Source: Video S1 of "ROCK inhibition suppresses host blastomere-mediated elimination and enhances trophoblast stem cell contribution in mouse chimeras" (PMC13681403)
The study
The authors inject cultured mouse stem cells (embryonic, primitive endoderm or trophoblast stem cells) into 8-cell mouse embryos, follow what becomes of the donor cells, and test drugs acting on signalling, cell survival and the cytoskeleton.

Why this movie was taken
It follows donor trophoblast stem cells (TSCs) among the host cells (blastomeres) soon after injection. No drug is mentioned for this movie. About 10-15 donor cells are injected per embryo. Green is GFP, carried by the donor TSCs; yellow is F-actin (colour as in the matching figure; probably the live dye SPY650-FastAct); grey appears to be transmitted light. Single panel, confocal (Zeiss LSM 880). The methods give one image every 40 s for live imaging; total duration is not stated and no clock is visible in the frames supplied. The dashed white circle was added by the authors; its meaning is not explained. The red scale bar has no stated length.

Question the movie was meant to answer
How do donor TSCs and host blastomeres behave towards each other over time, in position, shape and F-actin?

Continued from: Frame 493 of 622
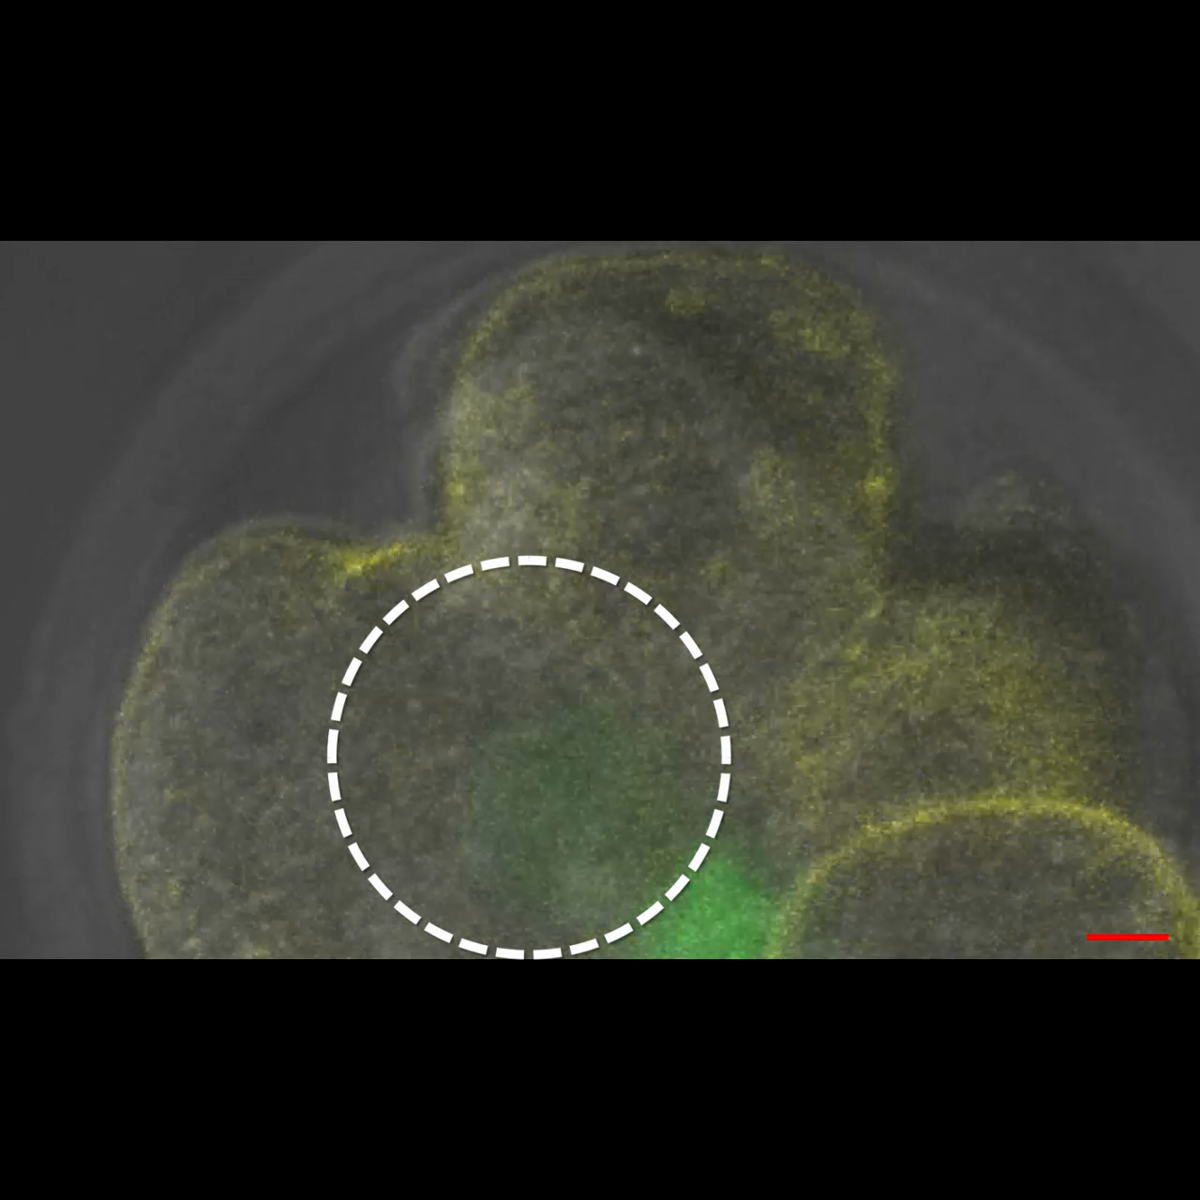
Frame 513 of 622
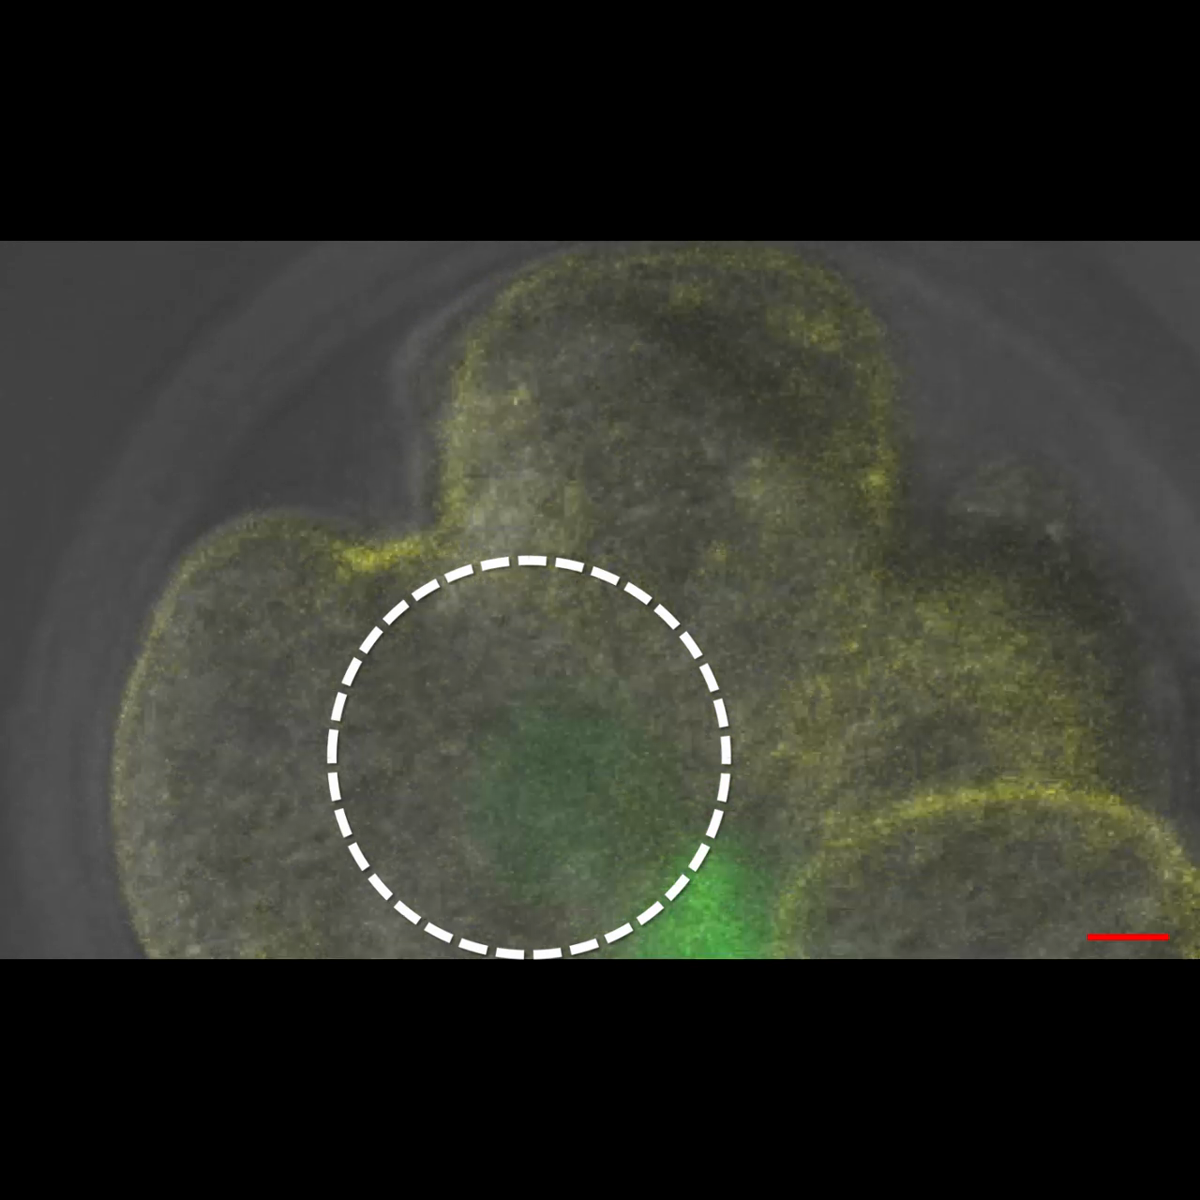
The two donor TSCs keep their places, one within the enclosing host's outline and the other in the wedge outside, so the arrangement looks settled at this level. The cells are still until one late, small step, when the enclosed TSC's GFP gathers into a slightly more compact, rounded patch and the outer TSC narrows, with a softer edge toward the lower blastomere. Real rounding of the enclosed donor is possible. However, the lower cell's F-actin-rich arch rises and broadens, and the blastomere above it dims, in the same step, so a slight depth shift is likelier.

The two donors' GFP now lies closer together, but their brightness still differs sharply and the outer cell sends no visible protrusion into the host. Neither a second entry nor an exit is shown. F-actin stays enriched at the cleft beside the middle blastomere, which remains open, so the hosts show no clear further compaction around their lodged donors.

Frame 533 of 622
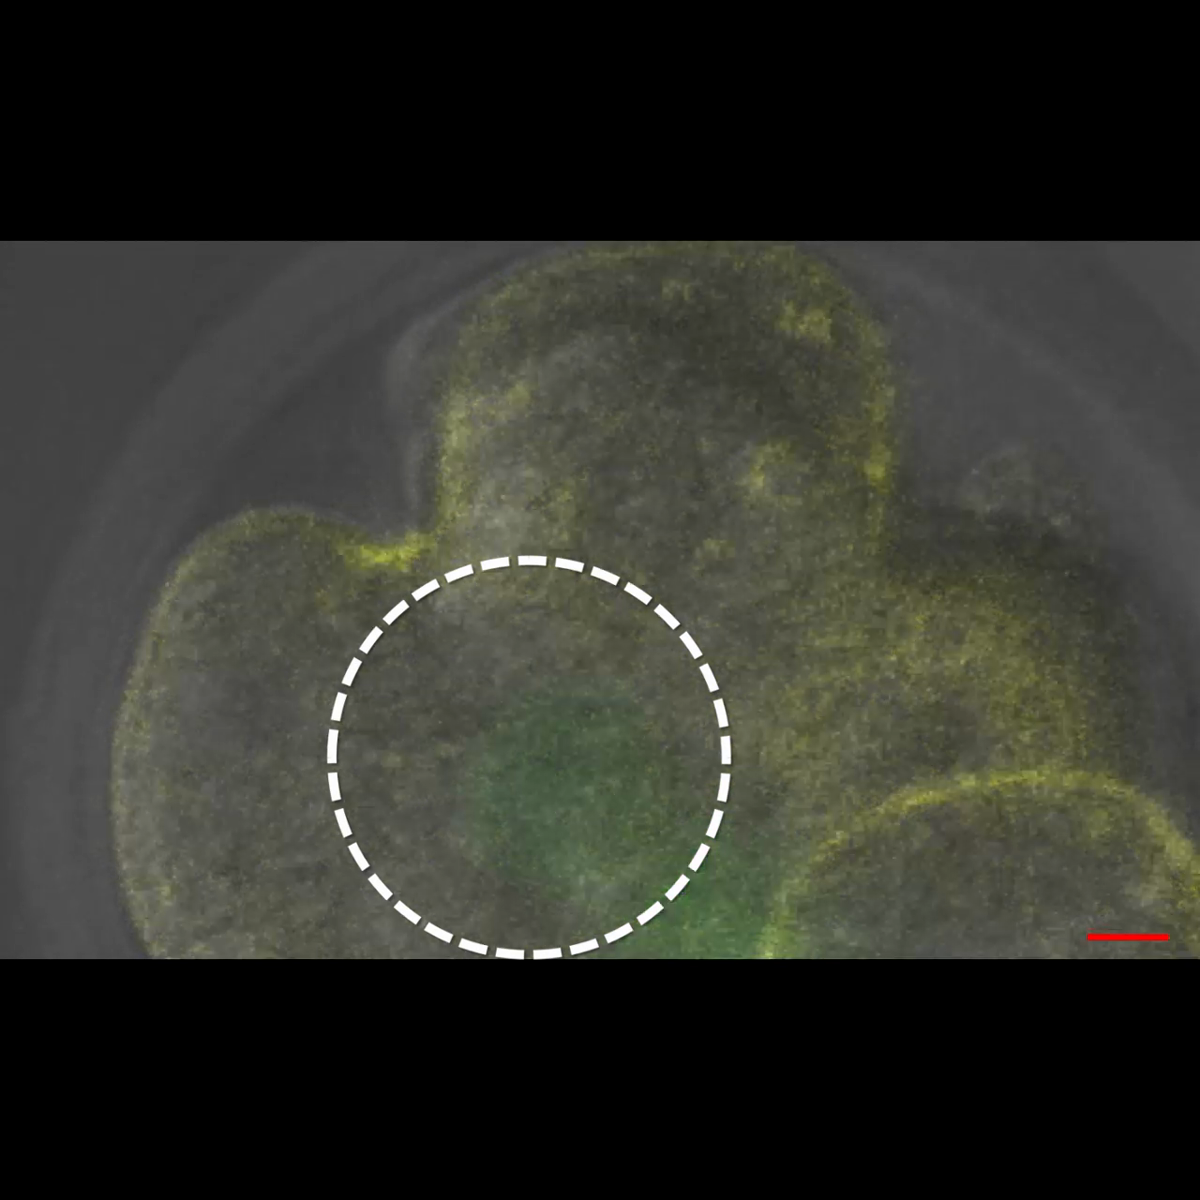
The enclosed TSC stays within the host blastomere's outline while the outer TSC again fades from the wedge, so the two donors still change independently. The cells are still until one late step. Then the outer donor loses most of its GFP, while the enclosed one becomes slightly clearer and rounder, with a better-defined edge away from the wedge. Bleaching or a general loss of signal would not spare the enclosed cell. Another passage out of the optical plane fits best, especially as the lower blastomere's F-actin-rich arch rises and thins in the same step; partial withdrawal of the outer donor remains possible.

The donors now have similar brightness and their GFP nearly meets, so the brightness contrast I used last time was not a lasting property. Their separateness rests on their independent changes, and a connection at another depth cannot be excluded. The enclosed donor shows neither exit nor leakage into the host. F-actin still marks the open cleft beside the middle blastomere, without clear compaction.

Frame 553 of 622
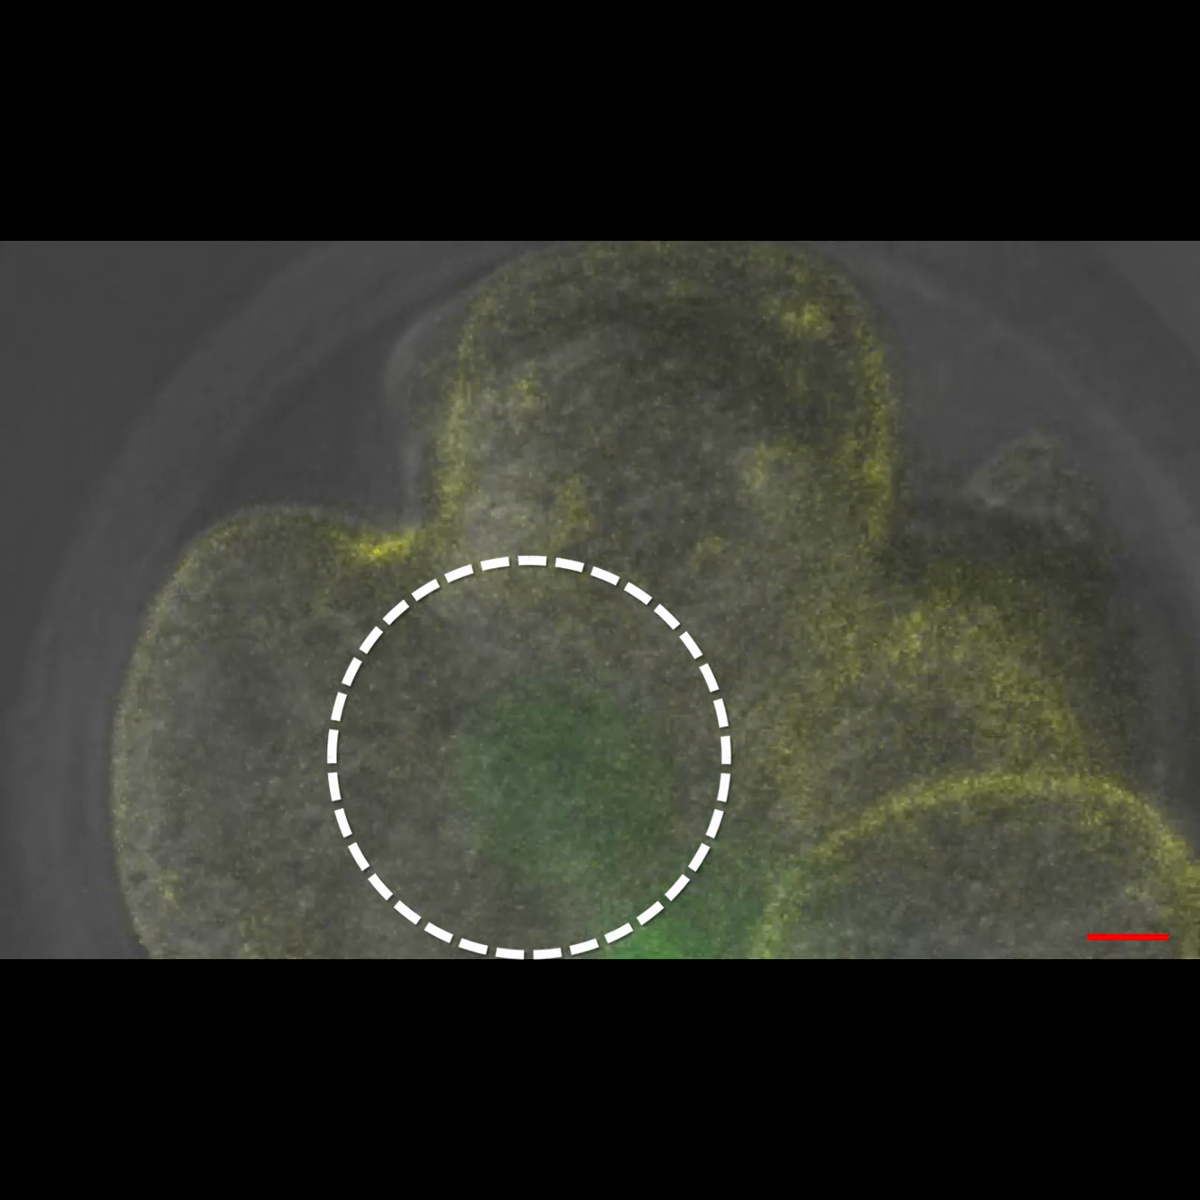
The enclosed TSC remains lodged within the host blastomere's outline, and the outer TSC stays in the wedge, so the donors keep the same arrangement. The cells are still until one late step. The outer donor's GFP then concentrates into a brighter patch low in the wedge, on the side facing the enclosing host, while it fades beside the lower blastomere; across the wedge as a whole it is slightly dimmer, so this is no full return. The cell may have shifted toward the enclosing host, or a different part of it may now be in the plane. The enclosed donor shifts slightly away from the lower blastomere and its edges soften, but it is barely dimmer and shows no leakage into the host.

That small shift could be real movement within the pocket. However, the middle blastomere's shoulder narrows and its internal F-actin patches fade in the same step, while the lower cell's arch becomes softer and broader, so a change in depth or slight rolling fits better. F-actin at the cleft beside the middle blastomere also weakens and shrinks, so its strength there depends partly on level and is poor evidence of a growing contact. The cleft stays open, without clear compaction.

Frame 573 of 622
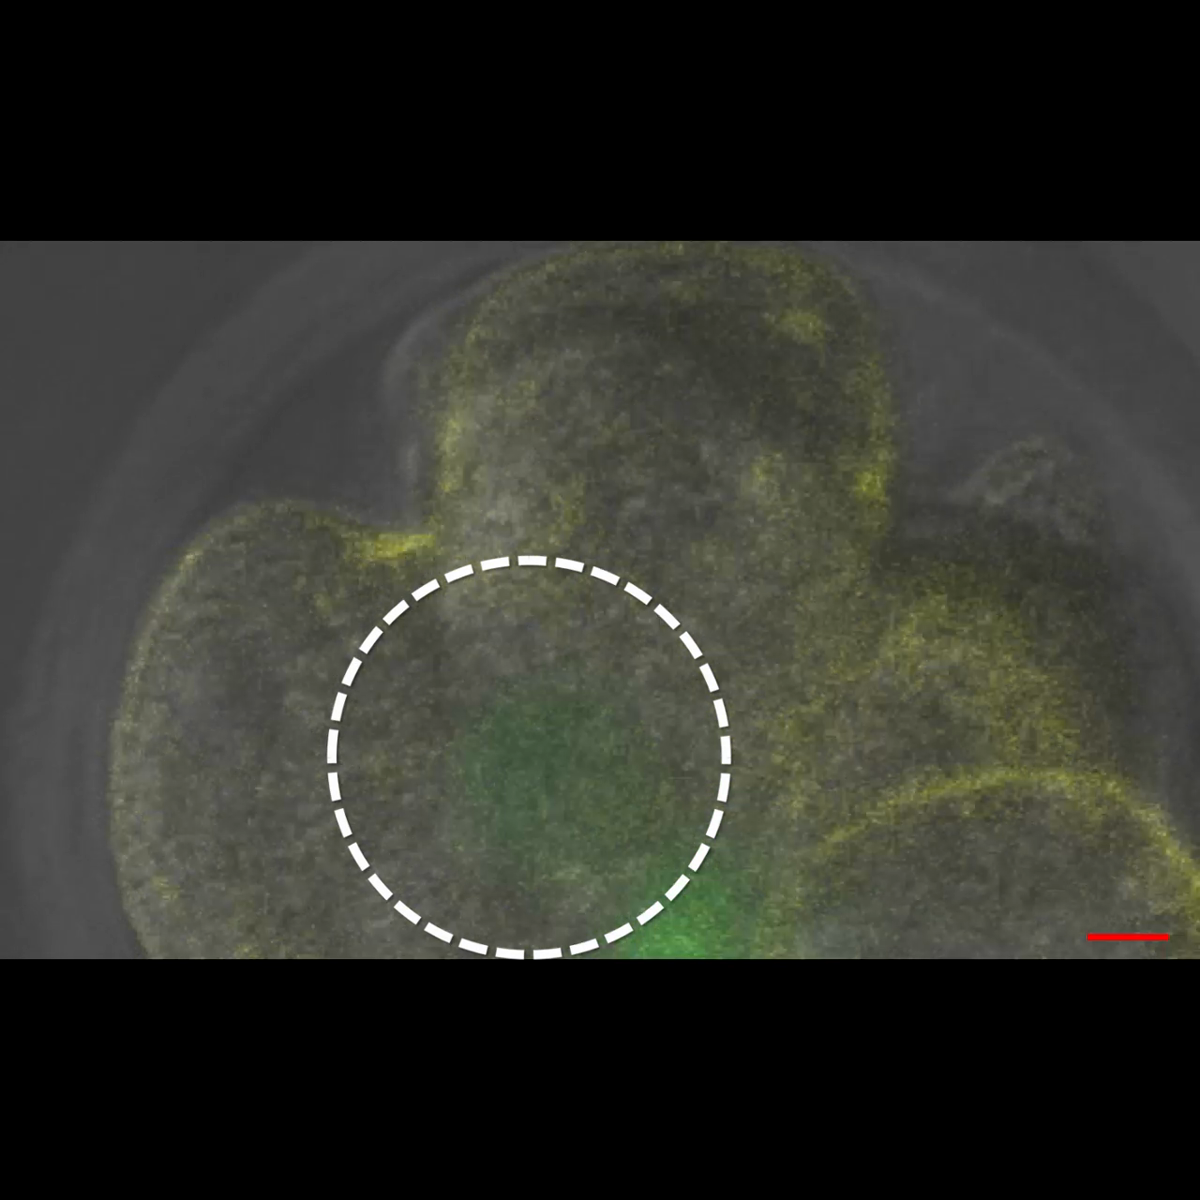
The two donor TSCs keep the same arrangement, one within the enclosing host's outline and one in the wedge outside. The cells are still until one late step, when the outer donor brightens and gathers into a compact body, while the enclosed donor dims and its edge away from the wedge softens. GFP passing from one to the other could look like this if the enclosed cell were leaving. However, no bridge appears, and a darker strip now parts them more clearly than before, so two cells at different depths remain likelier.

The lower blastomere fits that reading: its F-actin-rich arch loses the flank facing the outer donor, as a curved surface would if cut at another level, although image smoothing also blurs fine F-actin. Real loosening of that contact is possible but not shown. F-actin at the cleft beside the middle blastomere broadens again, so its earlier weakening was not lasting loss. The cleft stays open, without clear compaction.

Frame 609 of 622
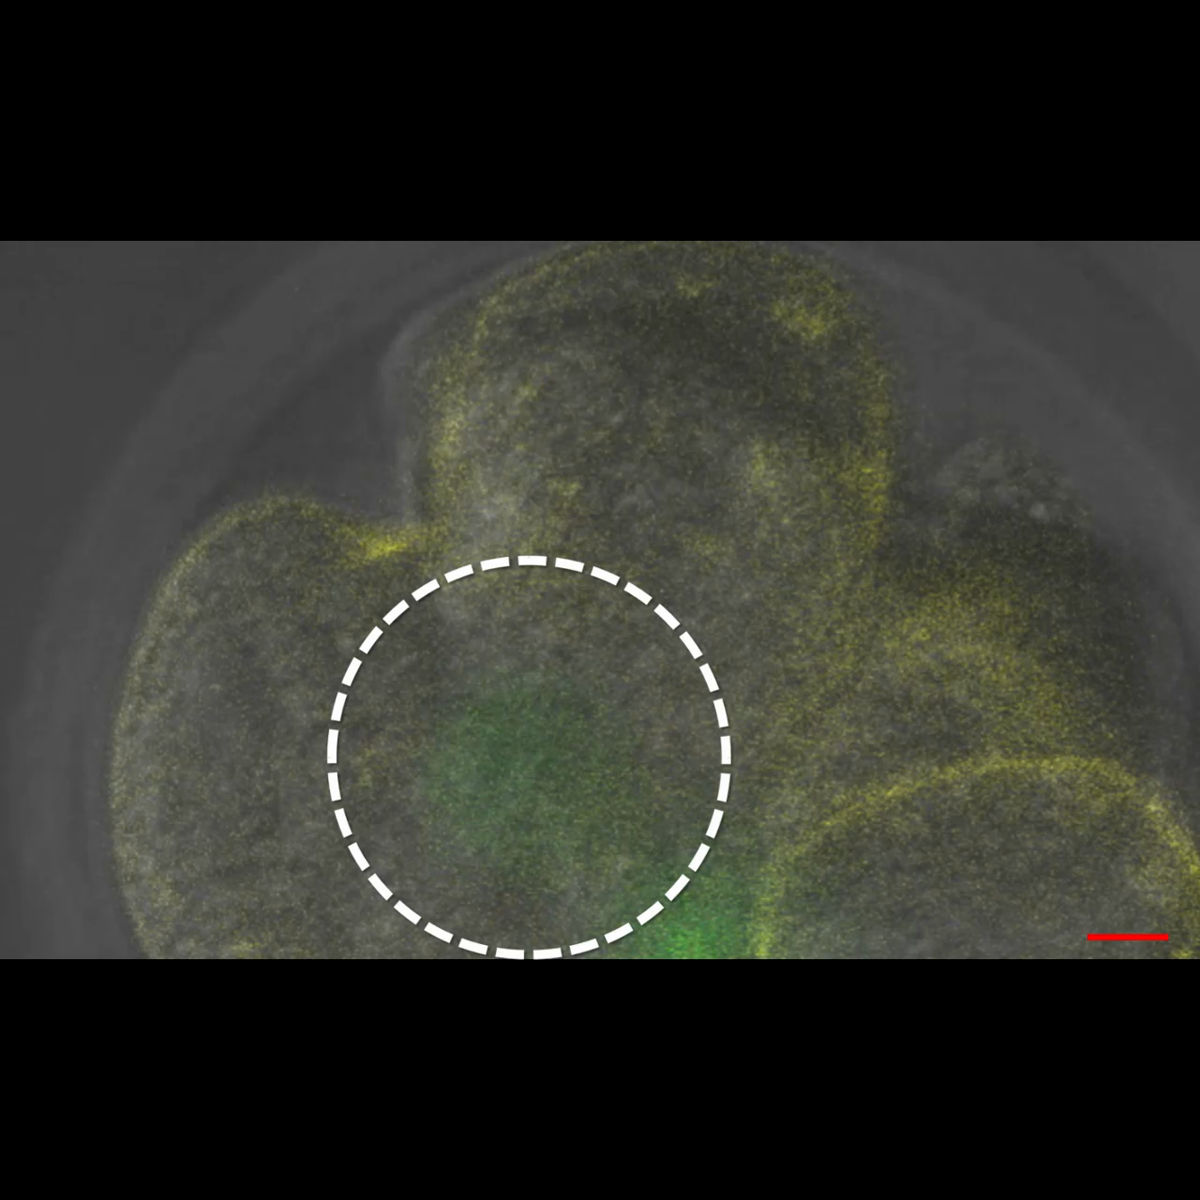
The enclosed TSC remains within the host blastomere's outline and the outer TSC stays wedged outside, so neither exit nor a second entry is evident as the movie nears its end. The cells are nearly still until one step past the middle of the interval. The enclosed donor's profile then broadens and shifts slightly away from the wedge, keeping a diffuse edge and showing no leakage into the host, while the outer donor narrows.

In the same step, the lower blastomere regains its F-actin-rich flank, now a steep border directly against the outer donor. Its disappearance last time was therefore not lasting loosening of that contact. The lower cell may be pressing into the wedge and squeezing the donor. However, the blastomere above it also loses F-actin signal and shows a faint inner arc, so a depth shift or slight rolling is likelier. F-actin at the cleft beside the middle blastomere shrinks again, and the cleft stays open, without clear compaction.

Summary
An 8-cell mouse embryo holds injected TSCs between large blastomeres, which normally compact through E-cadherin adhesion and actomyosin tension (known from other work). The movie shows 31 different images, most held for 20 frames, so abrupt steps alone do not mean a focus change. At 40 s per image it would last about 20 minutes, but this is a guess: clocks on companion movies run at about 50 and 67 s per image. F-actin fades from start to end, as bleaching would make it in forward play; in a companion movie whose clock runs backward it rises. Entry, rather than exit, is therefore the likely direction.

- Frames 1-151: host profiles all change together, mainly through depth drift; a TSC appears in the central gap, cupped by hosts.
- Frames 153-232: one host's F-actin border is interrupted beside this TSC, which extends a lobe inward, tipped by an F-actin crescent at 213.
- Frames 233-313: the TSC rounds up inside the host's outline as its GFP leaves the gap, and F-actin forms a band on the gap side.
- Frames 313-609: it stays inside, slowly dimming, while a separate TSC comes and goes in the wedge outside.

Host profiles keep drifting or rolling slowly. Compaction never clearly advances.

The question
Largely answered at this plane. In position, a TSC lodged between blastomeres moves into one of them within about five images (193-273), perhaps 3-5 minutes. GFP inside the host rises nearly fourfold as GFP in the gap falls by about 70%, with the total steady within roughly 20%, and this host's interior changes much more than the other blastomeres. A second donor revealed by depth is now unlikely, though one plane cannot exclude it. In shape, the donor constricts at the entry site and rounds up beyond it (249). In F-actin, the host border weakens at the entry site, a crescent caps the leading end (213) and thins (249), and a band then lies on the gap side (273-331). Which cell owns that actin, and whether the pocket seals, is not shown. No host lysis or donor expulsion is visible.

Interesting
1. A TSC enters a blastomere (191-273). I am fairly confident of entry, less of complete closure. It could be engulfment by the host or entosis-like invasion. Blastocyst cells are known to engulf apoptotic neighbours (PMC8085119), but this donor is not shown to be dying. Test with z-stacks over time, a host membrane marker, an extracellular dye and annexin V, then inhibit ROCK separately in donor and host.

2. F-actin is at the front first, then on the closing side (213-331). Entotic cells elsewhere carry actin at their rear (PMC4091095), whereas macrophage cups clear actin from the base and keep it where they seal (PMC4634337). The order favours a host cup, with moderate to low confidence, because the gap-side band could also be the donor's rear cortex. Label donor and host actin in different colours and add a myosin reporter.

3. The enclosed TSC dims without visible GFP leakage (273-609). Its GFP falls smoothly by about 40%, while F-actin in the host's cytoplasm falls by nearly half. Bleaching or deeper imaging therefore explains it best; acidification in a host vacuole or early death could be hidden beneath. Use a pH-stable reporter with lysosome, LC3 and caspase markers, and follow the cell to blastocyst.

